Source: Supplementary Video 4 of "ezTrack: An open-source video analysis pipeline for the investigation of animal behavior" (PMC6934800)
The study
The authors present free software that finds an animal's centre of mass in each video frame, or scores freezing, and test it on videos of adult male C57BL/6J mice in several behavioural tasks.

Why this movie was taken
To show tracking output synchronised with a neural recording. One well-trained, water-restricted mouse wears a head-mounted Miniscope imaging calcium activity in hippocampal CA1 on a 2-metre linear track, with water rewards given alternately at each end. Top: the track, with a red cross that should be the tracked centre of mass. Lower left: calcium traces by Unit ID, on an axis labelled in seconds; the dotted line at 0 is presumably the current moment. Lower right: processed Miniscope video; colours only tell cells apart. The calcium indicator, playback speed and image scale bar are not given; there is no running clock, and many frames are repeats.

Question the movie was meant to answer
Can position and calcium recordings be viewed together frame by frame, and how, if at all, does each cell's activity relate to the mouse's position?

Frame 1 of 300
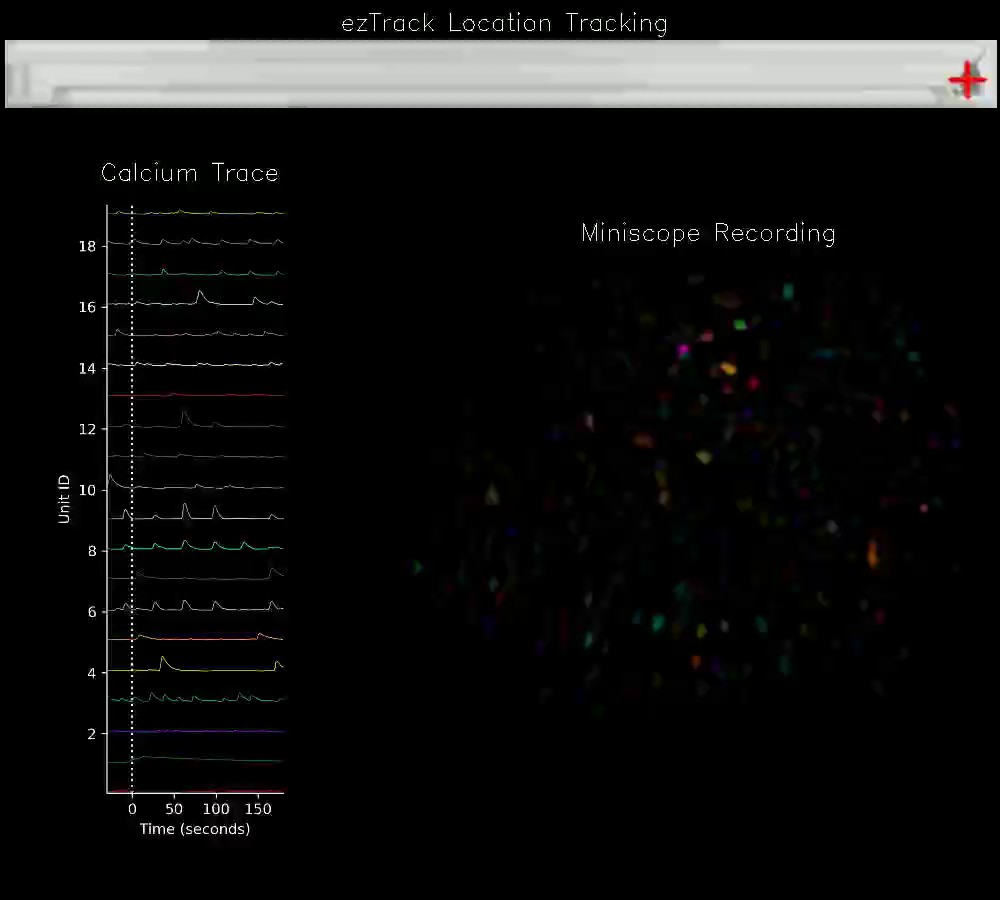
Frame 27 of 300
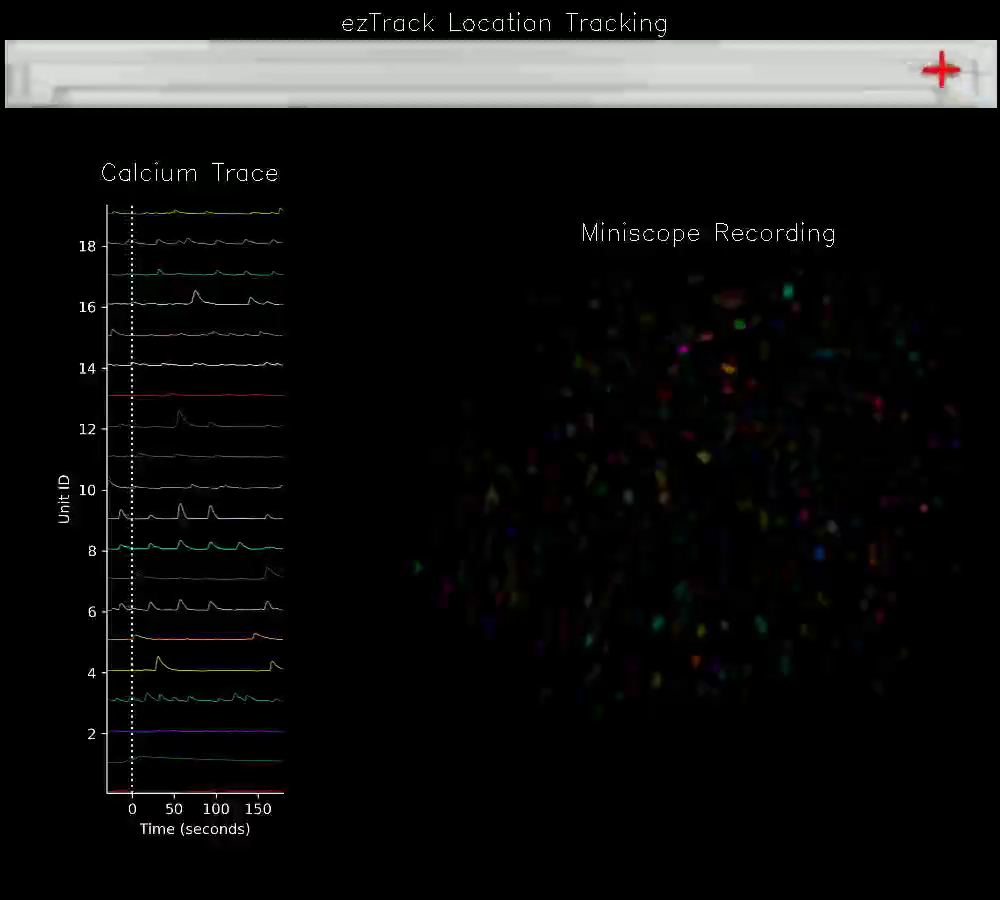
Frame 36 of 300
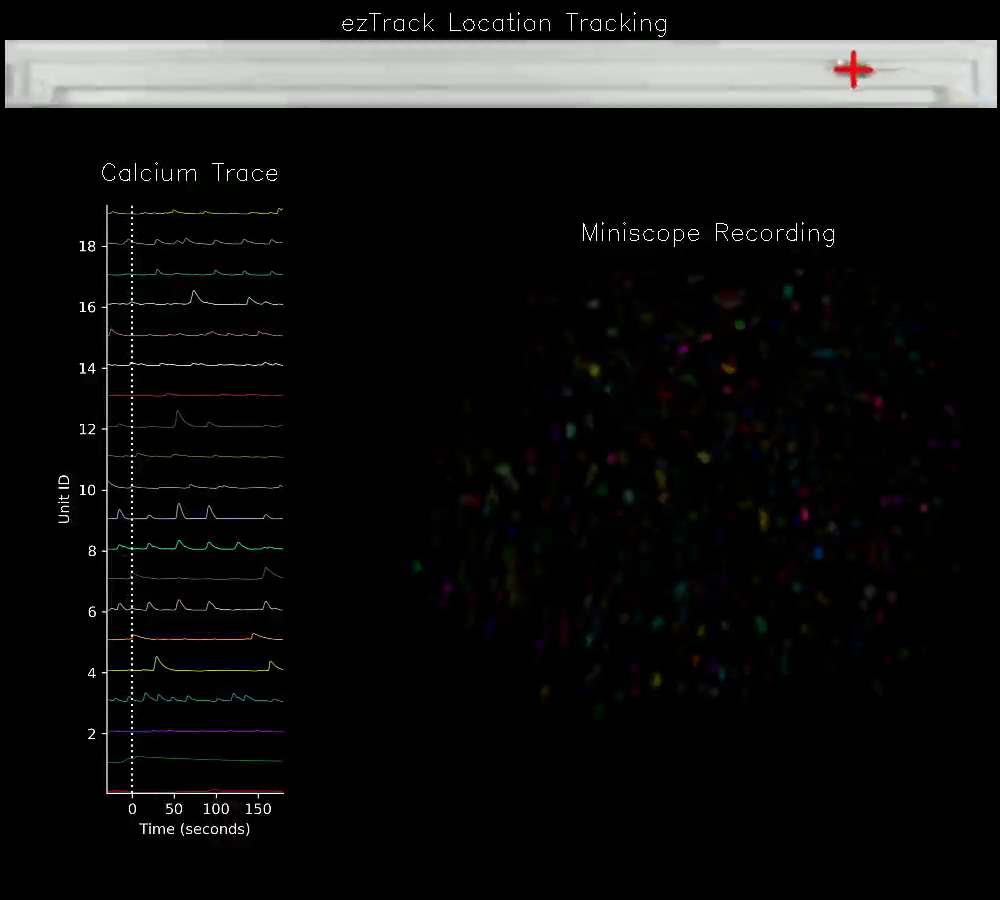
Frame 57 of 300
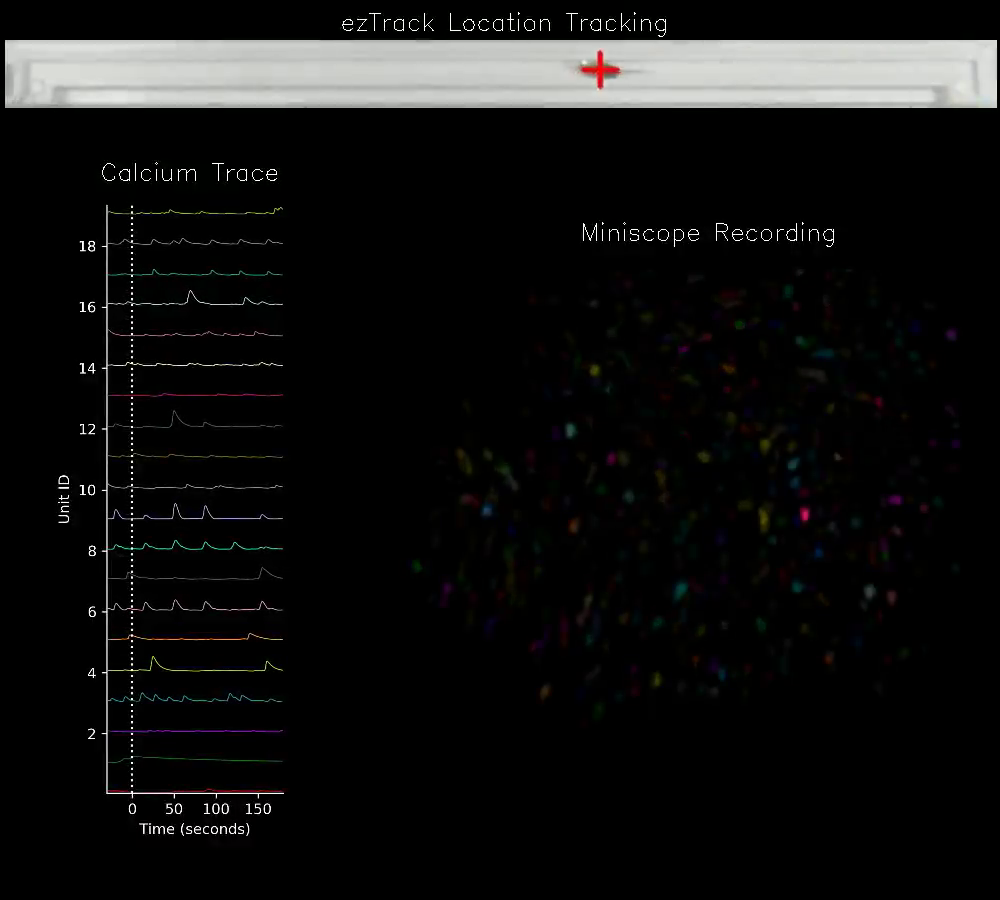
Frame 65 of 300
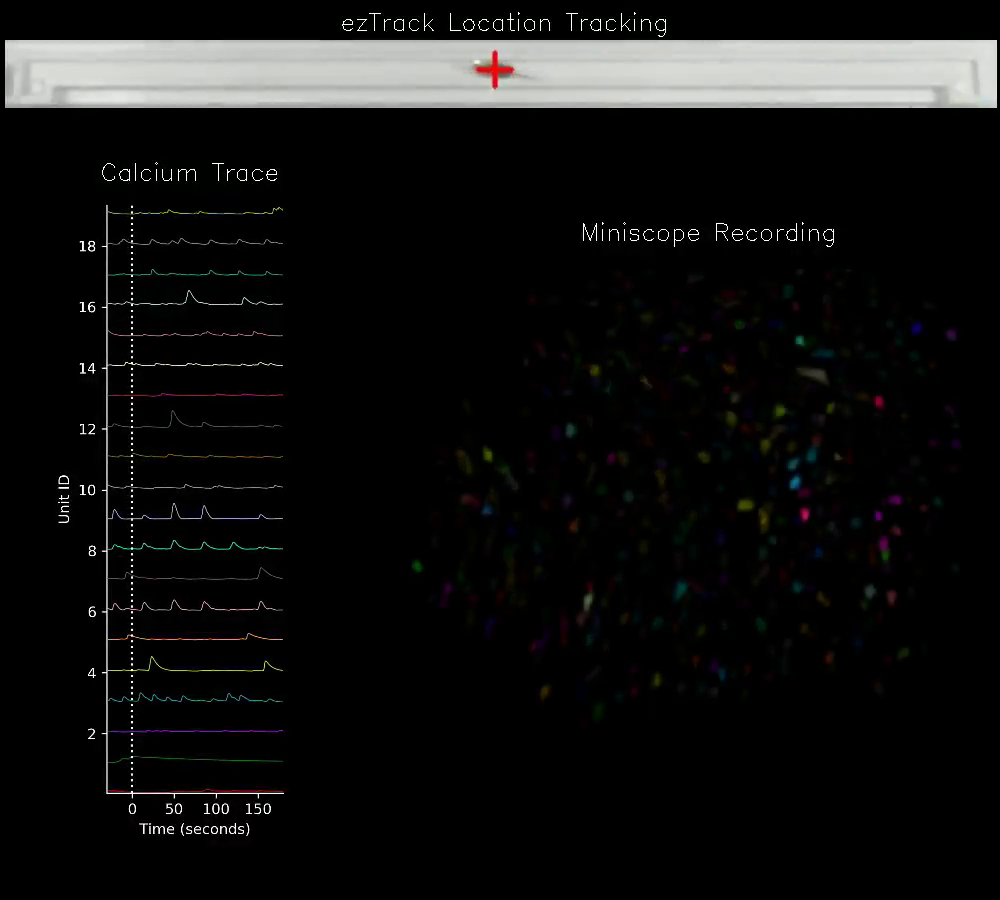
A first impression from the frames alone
The CA1 sequence repeats at a nearly fixed lag over the whole movie, whatever the mouse is doing. Seen: the notes report the repeat mainly for frames 77-129 against 251-299, but it seems to start at frame 1. Cells lit with the mouse at the reward end in frame 1 (an upper cell, one near the top margin, a low pair, one at the side and a pale one beside it) reappear together in frames 171-188, during the return run. A cell prominent at frame 27 returns around 205, and its elongated neighbour by 205-213. The strong cell of 43-57 returns weakly around 222. Cells of 77-93 return at 250-264, and those of 121-128 at 299. Each lag is roughly 172 frames. Stopping maps onto running, running onto running the other way, and running onto stopping. Inference: place, speed, heading or reward arrival should stretch or reset the sequence; a near-rigid lag suggests either an internally timed sequence of about 35 axis units or neural data not aligned with the displayed behaviour. Established: internally generated and time-cell sequences exist in CA1, but a rigid one that ignores running would be unusual, so misalignment is the first suspect.

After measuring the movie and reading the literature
Brain video outruns mouse video; sequence follows laps
The group of brain cells does light up again about 172 movie frames later, but that gap is probably the mouse's ordinary 35-second round trip; it looks unrelated to the mouse because the calcium panels appear to play roughly 1.4 to 2.2 times faster than the mouse panel.

A mouse shuttling for water should bring its CA1 place cells back in order on every round trip. The first reader saw the ensemble return after about 172 frames whatever the mouse appeared to do, and suspected an internal clock or misaligned data. Timestamps, source traces and the movie's code are unavailable, so the cause below is inferred.

The return is real but seen once. The correlation band peaks at 171-172 frames (bootstrap 170-173), above 500 of 500 circular-shift nulls. It is less rigid than described: steady for frames 79-127, but frames 1-37 all match 180-182 and the ridge is negative for frames 31-90. Displayed position does not predict the pattern: two stays at the right end correlate at -0.24, frames 172 apart at +0.14.

Time scales explain it. Traces scroll 0.2 axis seconds per frame, so the lag is 34.4 s. Fig 3B's round trips last about 35 s at 30 fps. Units 6, 8 and 9 share intervals of 34.8, 35.7, 36.2, 35.1, 32.2 and 42.8 s; laps 3-9 last 35.4, 34.1, 35.0, 35.1, 31.4 and 42.9 s. Lap 3 is the best start for 4 of 4 landmarks; 1-3% of interval orders do as well. Of 19 units read, 11 could be tested and 7 cluster at a lap phase; 4 do not. Same-phase similarity exceeds 500 of 500 shifted nulls, also without units 6, 8 and 9.

Against this, a fixed 35.7 s clock does nearly as well across all units (0.338 against 0.383). The preference for laps rests mainly on one short and one long lap in three co-active units.

The mouse panel runs on another time base. It takes 125.6 movie frames between mid-runs; 23 of 23 laps in Fig 3B imply 2.7-4.4 frames per movie frame, against 6 for the neural panels, a ratio of 1.4-2.2. That would hide the link with place.

Downsampled calcium data stepped by index would produce this; Minian offers downsampling, but its use here is not stated. An extra offset is possible, and which lap is shown is unresolved. Figs 2 and S1 show track runs with different trial counts, so more than one recording or frame rate may be in the paper.

In the parts read, the paper plots the laps but not the mismatch. The biology is probably ordinary lap-locked activity. The lesson is a caution: Video 4 should not be used to judge where cells fire. Fig 3C was not tested.

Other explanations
(a) Internally timed sequence ignoring running, about 4%. For: weak relation to displayed position, steady lag over frames 79-127, a fixed 35.7 s clock nearly as good across 19 units. Against: the rhythm shortens to 32 s and lengthens to 43 s where the laps of Fig 3B do; fixed clock RMS 1.93 s against 0.75-1.3 s; 6 of the 7 lap-phase units cluster more tightly on laps than on the clock, though by small margins.
(b) Neural data offset in time but played at the right rate, about 5%. Against: 23 of 23 laps need a behaviour rate below 6. An additional offset is not excluded: the trace start is at about 98-115 s depending on landmark.
(c) Same-index stepping of half-rate calcium data from session start, mouse on lap 1, about 5%. For: lap 1 gives 2.97, almost an exact factor of two. Against: neural intervals aligned to lap 1 give RMS above 2 s and r near zero.
(d) Fig 3B and the movie come from different sessions, about 2%. For: Fig 2J shows 93 trials and Fig S1 20 trials in 6,000 frames, against 23 round trips in Fig 3B, so the paper does contain more than one track recording or frame rate, although Methods say a single session. Against: the lap intervals match the movie's traces.
(e) Codec or display artefact, about 1% for the whole band. For: near-static opening. Against: the band also joins frames 79-127 to 254-300, and the traces show the same period.
(f) Chance overlap of slow transients, about 1%. Against: above 500 of 500 circular-shift nulls.

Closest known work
Nearest: PMC9205633 (Minian, same laboratory's pipeline; opened in passages): 2 m track, 15 min, about 27,000 frames at 30 fps, behaviour aligned by acquisition timestamps, running directions separated, place cells stable. Same kind of experiment and ordinary place coding; frame downsampling is an option. It does not discuss this movie, in the passages read. PMC6934800 (source; opened): plots the laps, does not report the recurrence or mismatch. PMC10712950 (opened in passages): hippocampal time and distance cells in rats on a treadmill; relevant to the timed-sequence rival, but tied to run episodes. PMC8775446 and PMC8017225 (listings only, not opened): CA1 miniscope place cells. What is left as new is only a caution about Video 4. I found no report of a movement-independent 35 s CA1 sequence in five searches, a small search.

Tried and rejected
Matching neural patterns to displayed position: no relation. ROI-identity shuffle as a null: the data fell below it, but its baseline is not comparable. First scroll-rate estimate from whole-panel correlation was inconsistent because static parts dominated; replaced by per-unit tracking. Automatic axis-tick finding failed, so the scale was read from the enlarged panel; the lap-fit slope near 1.0 supports it. Other starting laps: worse fits. Rendering the movie's run at several rates beside Fig 3B did not settle which lap is shown. Per-unit phase test: 7 of 11 pass; its p values test a rhythm near 35 s, not laps over a clock, and its start time came from units 6, 8 and 9.

